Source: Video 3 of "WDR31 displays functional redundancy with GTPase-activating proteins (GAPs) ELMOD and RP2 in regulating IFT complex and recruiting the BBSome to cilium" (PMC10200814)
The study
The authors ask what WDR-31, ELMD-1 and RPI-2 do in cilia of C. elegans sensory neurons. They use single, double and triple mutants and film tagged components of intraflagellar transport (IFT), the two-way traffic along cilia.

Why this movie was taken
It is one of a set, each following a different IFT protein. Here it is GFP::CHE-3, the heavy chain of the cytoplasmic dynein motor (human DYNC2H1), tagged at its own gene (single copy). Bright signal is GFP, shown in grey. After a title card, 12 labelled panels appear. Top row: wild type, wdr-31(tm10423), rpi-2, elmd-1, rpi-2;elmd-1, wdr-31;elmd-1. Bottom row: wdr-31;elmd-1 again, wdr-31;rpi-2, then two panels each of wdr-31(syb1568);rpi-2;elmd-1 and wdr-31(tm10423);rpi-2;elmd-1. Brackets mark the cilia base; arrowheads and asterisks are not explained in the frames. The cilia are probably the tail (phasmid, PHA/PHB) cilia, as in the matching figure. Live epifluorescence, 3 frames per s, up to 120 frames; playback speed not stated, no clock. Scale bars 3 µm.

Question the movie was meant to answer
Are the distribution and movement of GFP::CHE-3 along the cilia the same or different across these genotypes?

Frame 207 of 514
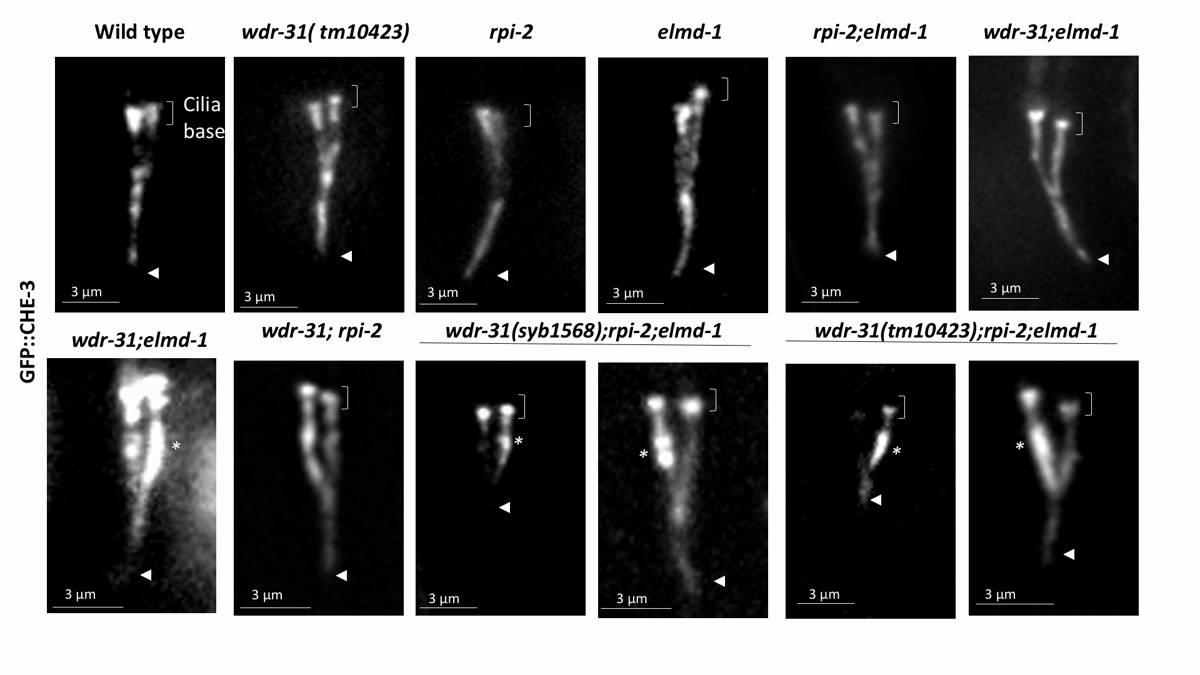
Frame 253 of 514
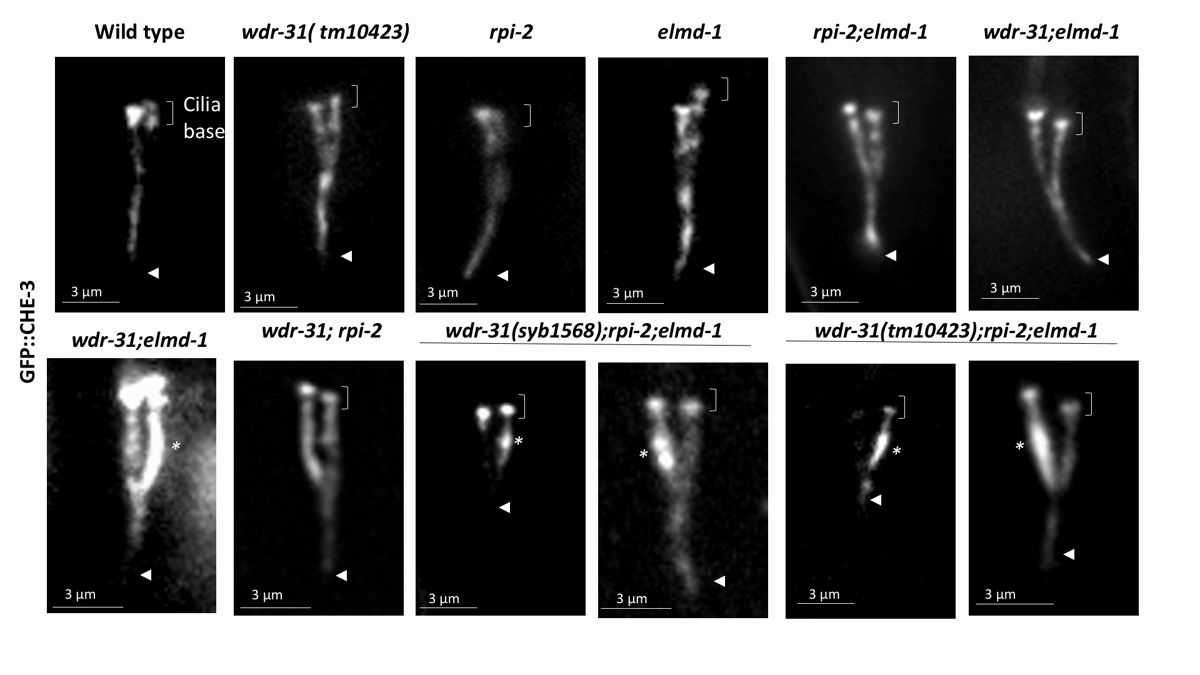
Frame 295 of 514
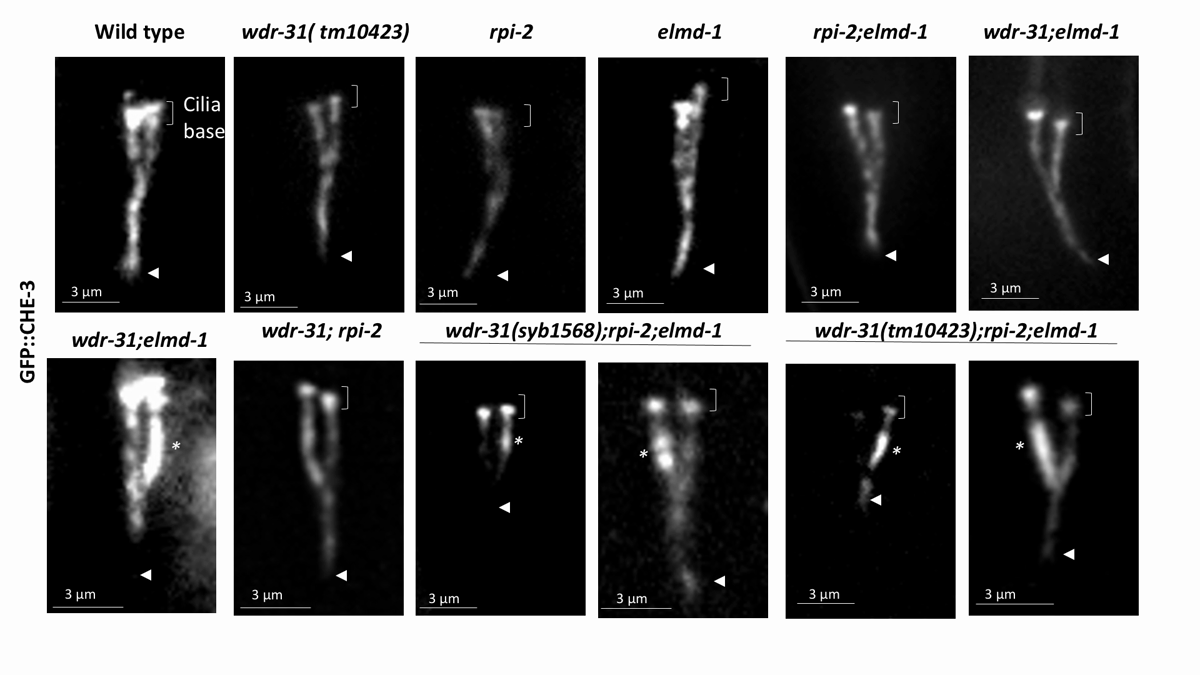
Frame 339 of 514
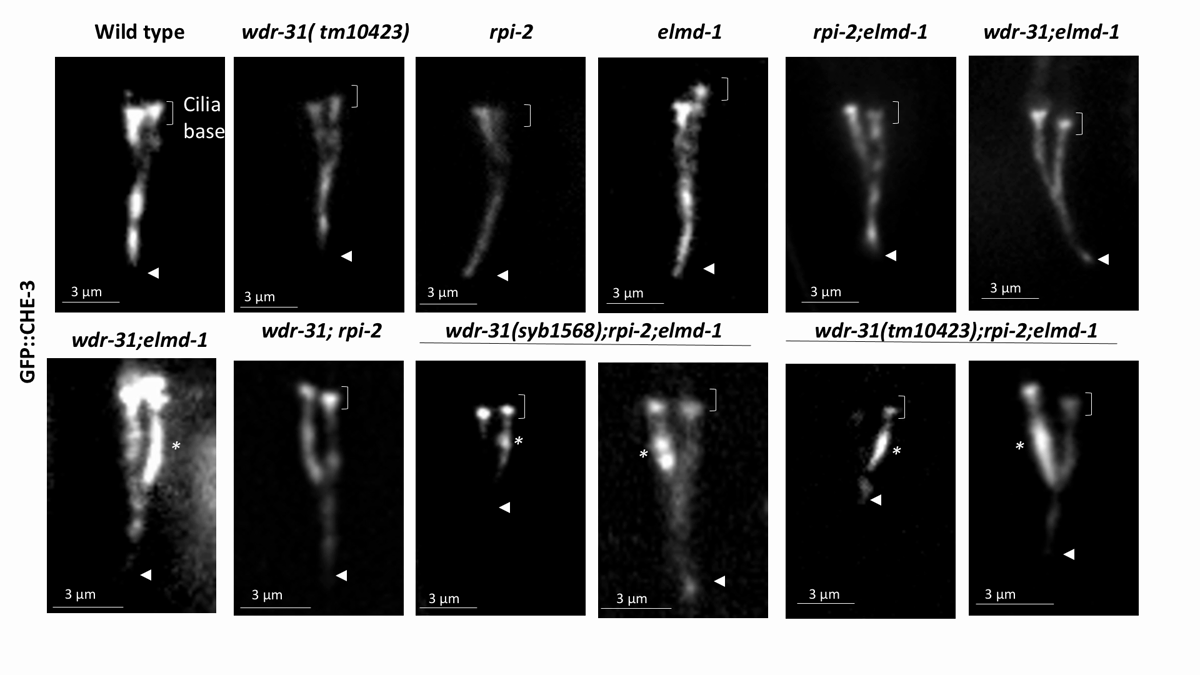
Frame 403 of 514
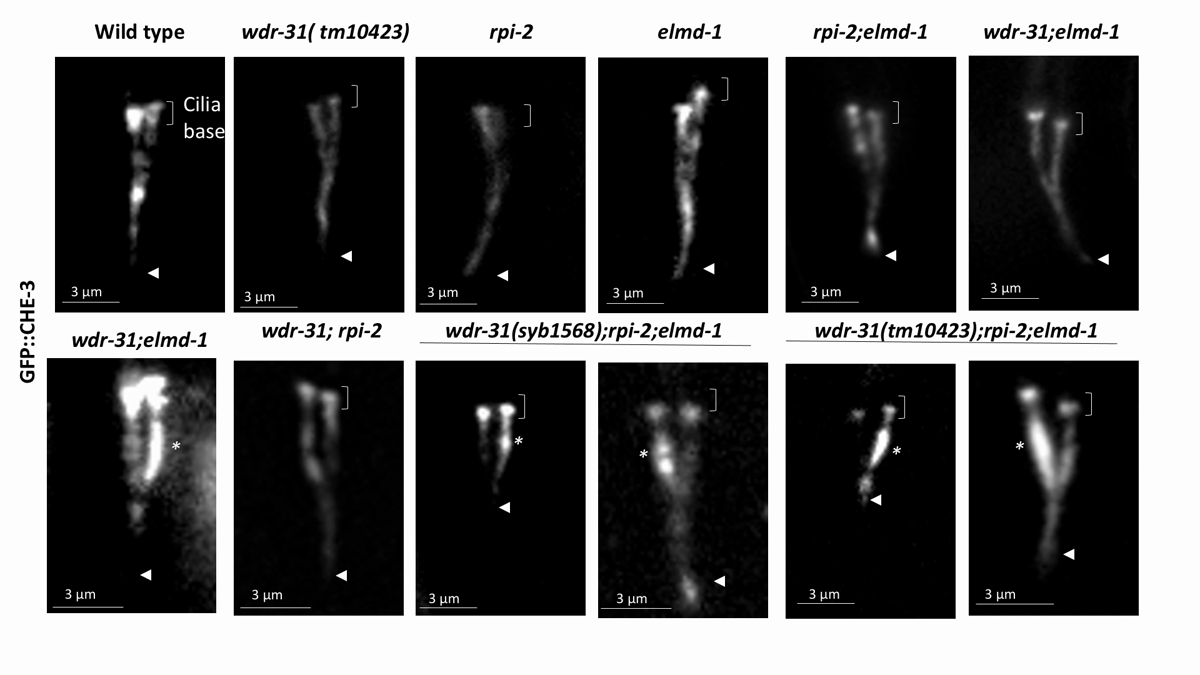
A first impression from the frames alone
A dynein patch breaks off the pool and moves outward, leaving the pool behind. Seen: the pool brightens, extends distally, then a patch separates and moves about 2 µm tipward before fading, while a compact spot remains. Established: dynein-2 travels outward as kinesin cargo. Inference: at least part of the pool remains accessible to outbound kinesin trains, or a train passes through it, so this is a leaky slow zone rather than a dead aggregate. A stock made only of stalled returning motors would not readily predict this. It is one event, and the cilia lie close together.

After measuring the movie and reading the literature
Outbound dynein train probably crosses a mutant cilium's pool
In one worm cilium where dynein piles up, a bright patch that seemed to break off the pile can be followed back toward the cilium base, so it is probably an ordinary outbound transport train passing the pile.

In worms lacking WDR-31, RPI-2 and ELMD-1, dynein-2 gathers in a bright pool part way along the tail cilia. The first reader saw a patch leave one pool and run tipward, and proposed that the pool is leaky, or that a train passes through it.

What cannot be settled comes first. Whether the pool's own motors leave needs photoconversion or bleaching, which this one-colour movie lacks. The link across the pool is tested but mixed: fully scrambled nulls never match it (0 of 25), yet nulls that shift only the downstream half match it in 2 of 25. The path search was seeded near the base and allowed only outward steps. Outside this event the correlation is not significant, and linkage reaches significance in 0 of 3 other triple-mutant panels. The same test fails in wild type, so it is weak rather than a refutation.

The patch itself is real. The panel holds 90 distinct images before looping; the event spans five, about 1.3 s. The patch moves 1.66 µm while the pool stays put. But a kymograph shows a bump near the base about ten images earlier, reaching the pool at frame 301, when the pool is briefly brightest, and continuing outward. Speed rises from 0.68 through 0.98 to 1.31 µm/s, though the last two positions are faint. The partner cilium is too dim to supply the patch.

In this one traced event, the best explanation (about 70%) is the reader's second option: an ordinary outbound train crossing a standing accumulation. 'Breaks off' is an impression made by starting at frame 309. If so, this pool does not block passing trains. The train's signal rises from about 400 to 590 just beyond the pool, and the pool dips and recovers; that permits some exchange, but a gap between trains would look the same. Eight peaks cross the distal flank, and only this one was traced upstream.

By eye, the OSM-6 movie has tracks on both sides of a similar accumulation; the IFT-74 and OSM-3 movies are uninformative and the IFT-140 movie has no mid pool.

The source paper reports the pools (Fig 5A) and states, as data not shown, that CHE-3 flux is unchanged in both directions, so trains running past a pool are expected. Base-to-tip trains carrying dynein are known in wild type (PMC5331336). Figs 6, 8 and S7 leave out CHE-3. What is new is one probable sighting of a train crossing this pool; interest is low.

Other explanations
1. Passing train that also picks up pool motor in a meaningful amount: about 15%. For: bump rises from about 400 to about 590 just beyond the pool; pool dips to 1,839 at u78. Against: the rise lasts two images, the pool recovers within 0.7 s, and the dip may be a gap between trains.
2. Two unrelated trains, or a train and a pool fluctuation, joined by chance: about 8%. For: 2/25 shifted nulls score as high, and the search allowed only outward steps. Against: bump seen in the unfitted kymograph in step on both sides.
3. Pool fragment breaking off, as the title says: about 4%. For: impression in f309-321. Against: signal upstream ten images earlier.
4. Partner-cilium train projected here: about 2%. Against: partner arm dim, ridge on the marked arm until the merge.
5. Drift, focus or display artefact: about 1%. Against: base and pool stay in place; loop only after image 90.

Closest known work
Nearest: PMC10200814 (source, opened): same animals and marker; pool reported and CHE-3 flux stated to continue both ways; no view of a train crossing the pool. PMC5331336 (opened in passages): wild-type phasmid cilia, dynein carried outward on continuous base-to-tip trains, pauses in 14% of anterograde single-molecule tracks, turns along the whole cilium; same motor complex and motion, no mutant pool. PMC3112216 (opened in passages): dynein-2 goes to the tip as kinesin-2 cargo; no pool. Abstract listing only: PMC11043347, dynein cargo entry; PMC5451262, FRAP of the basal pool in Chlamydomonas. Left as new: one probable sighting of a train crossing the CHE-3 pool.

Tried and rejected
Counting flank crossings as pool releases: rejected, since bumps also occur upstream and peak counts give no direction. Lag correlation as a general test: not robust without the main event, and fails in wild type. Mass balance for pool loss: cannot separate exchange from a gap between trains. Second syb1568 triple panel, a bright train beyond the pool at images 8-16: pool clipped, upstream match hidden, and an outbound track in the partner cilium at the same time. First panel crops misplaced, redone.

